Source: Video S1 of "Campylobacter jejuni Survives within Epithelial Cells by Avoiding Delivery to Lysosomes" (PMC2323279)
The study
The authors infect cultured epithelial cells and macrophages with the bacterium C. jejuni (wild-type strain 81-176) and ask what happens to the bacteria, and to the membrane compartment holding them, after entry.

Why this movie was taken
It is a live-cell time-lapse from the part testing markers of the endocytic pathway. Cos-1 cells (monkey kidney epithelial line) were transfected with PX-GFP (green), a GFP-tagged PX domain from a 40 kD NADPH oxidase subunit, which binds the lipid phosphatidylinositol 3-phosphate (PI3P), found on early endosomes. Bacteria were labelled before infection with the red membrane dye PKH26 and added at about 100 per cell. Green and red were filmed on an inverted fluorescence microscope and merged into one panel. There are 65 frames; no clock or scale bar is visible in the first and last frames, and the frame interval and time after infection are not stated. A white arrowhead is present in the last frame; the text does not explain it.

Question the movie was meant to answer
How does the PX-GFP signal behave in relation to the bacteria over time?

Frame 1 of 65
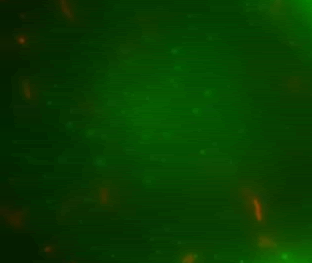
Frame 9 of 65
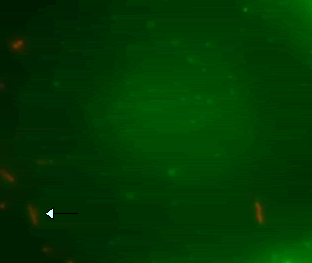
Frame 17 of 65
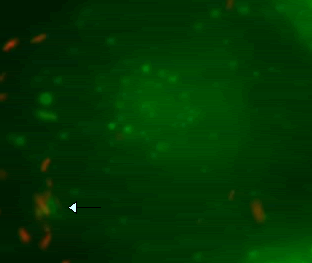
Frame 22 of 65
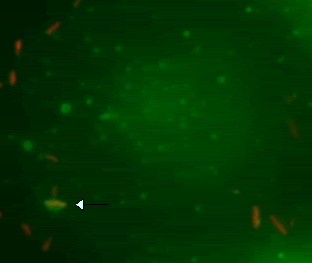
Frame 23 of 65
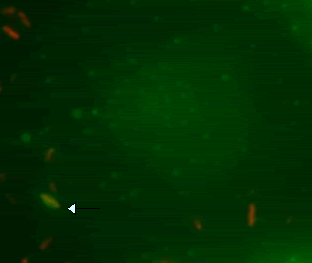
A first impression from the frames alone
PI3P-rich compartments arise in a local cluster around both infection events, then no further large ones appear. Seen: within about ten frames this margin gains a large round PX-GFP compartment beside the weakly labelled rod, a coat on that rod, a second round compartment slightly outward, and the PX-GFP patch and vesicle beside the arrowed rod. I see no comparable new large compartment in the following forty or so frames, although bacteria keep visiting the same margin. The round compartment and the neighbouring rod brighten in parallel. Known: macropinosomes and phagosomes both gain PI3P soon after sealing. Inference: local ruffling or a signalling patch may have taken up fluid and bacteria together, so entry would be a regional event rather than independent zippering of single rods. A focus change in the same frames could exaggerate the synchrony.

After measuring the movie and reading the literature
Bacteria-free PI3P compartments brighten beside entering Campylobacter
In one filmed cell, two large compartments without visible bacteria brightened with an early-endosome lipid marker over the same frames as the coats on two nearby Campylobacter rods; whether the bacteria caused them, or were taken up in the same event, was not tested.

What cannot be shown comes first. The idea that Campylobacter entry is a regional event needs a fluid tracer, an actin or membrane marker, uninfected margins, depth stacks and more cells. None is available: this is one PX-GFP cell with two red-free discs, one patch and two rods. The control for the start of the event also came out against it: when the blurred cell refocuses at frames 10-12, bright discs return equally in the margin and elsewhere.

What is seen is still real. Over frames 10-22 one disc without a visible rod rises more than fivefold in contrast while shrinking from about 15 to 10 pixels; the coat on a weakly labelled rod, a second disc and the patch beside the arrowed rod brighten over the same period. Focus does not explain that growth: the disc's site is empty in sharp frames 3-4, and after frame 13 it nearly doubles while distant puncta stay flat. In frames 17-22 discs above 0.7 contrast occur only in the margin (1.67 per frame and 0 elsewhere).

Several measurements pull the other way. By number there is no margin excess (3.67 and 3.83 per frame). Disc and rod share a trend (r=0.82), but their steps correlate at only 0.33. The 'cluster' covers about half of the free margin in view. No new margin disc above 0.45 appears after frame 22, but abrupt green drops and fading make this informative only to about frame 47.

Video S3, one cell with flotillin, shows a clearer related event: a corner brightens 2.5-fold while another margin area hardly changes, then resolves into bacteria-free rings moving inward with one rod. It starts a frame before a rod is seen there, so cause is open. The paper reports these vesicles and its model figure draws empty circles beside the vacuole. It does not discuss such compartments for PX-GFP in the passages found; the PX-GFP image figure, S3, could not be displayed.

I prefer local uptake at an active margin, at about 0.45, over coincidental macropinocytosis at 0.33. A disc that is largest when dim fits a newly sealed macropinosome, but that is inference. Cytochalasin D raised invasion to about 290%, which weighs against actin ruffles as a requirement.

The nearest opened paper is the source itself; the nearest mechanism is Shigella's PI3P-positive macropinosomes. What remains new is small: PI3P on bacteria-free compartments beside C. jejuni, in one cell.

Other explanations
1) Coincidental constitutive macropinocytosis or endosome activity at the free margin, ~0.33. For: no baseline cell, rods nearly always nearby (~3-4.5 per frame), flotillin corner brightens before a rod is seen in it, no excess by number. Against: no disc >0.5 anywhere in f1-9 and no new margin disc >0.45 after f22, though f6-9 are blurred. 
2) Compartments already present at another depth, revealed by refocusing, ~0.15. For: bright discs return in both areas at f10-12. Against: site of A empty in sharp f3-4 and growth continues after f13 with controls flat; f3-4 may be sharp at another depth. 
3) Fusion of ordinary early endosomes, ~0.07. For: C is small and already bright at f12. Against for A: largest when dimmest, then shrinks. 
A disc holding an unlabelled bacterium cannot be excluded, since B is weakly labelled; the discs are round, not rod-shaped.

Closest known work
NEAREST, opened: PMC2323279 (the source) reports bacteria-free flotillin vesicles right after C. jejuni entry, some fusing with the vacuole. Left as new: PI3P on large bacteria-free compartments, brightening alongside rod coats, in 1 cell. 
PMC4868309 (opened): Shigella entry forms PI3P-positive (2xFYVE-GFP) macropinosomes around a separate bacterial vacuole, with dextran and correlative EM. Same arrangement; different pathogen and far stronger proof; there rupturing vacuoles were never FYVE-positive, here rods are coated. 
PMC10027602 (opened): review; C. jejuni evidence fits both zipper and trigger entry. PMC3286397 (opened): ruffles and filopodia with C. jejuni by EM; no live PI3P. PMC8927770 (opened at passages): LC3 at C. jejuni entry sites via Rac1. 
Abstract only: PMC7485983 (Shigella clusters macropinosomes), PMC3406100 (several Salmonella share a ruffle). PMC3262099 (C. jejuni ruffling) could not be opened.

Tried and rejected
Synchronous, margin-specific onset: rejected as shown, because bright discs return equally elsewhere at f10-12. Focus as the whole cause: rejected for the growth of A after f13. Display scaling or bleaching as the cause of growth: rejected, mean green falls slowly over f10-22 while contrast rises. Counting large objects: no margin excess; kept as evidence against. Random-placement test: not run, one free margin and too few objects. S3 blob counts: noisy, not used; S3 green halves at f18->19, so only f1-18 used.

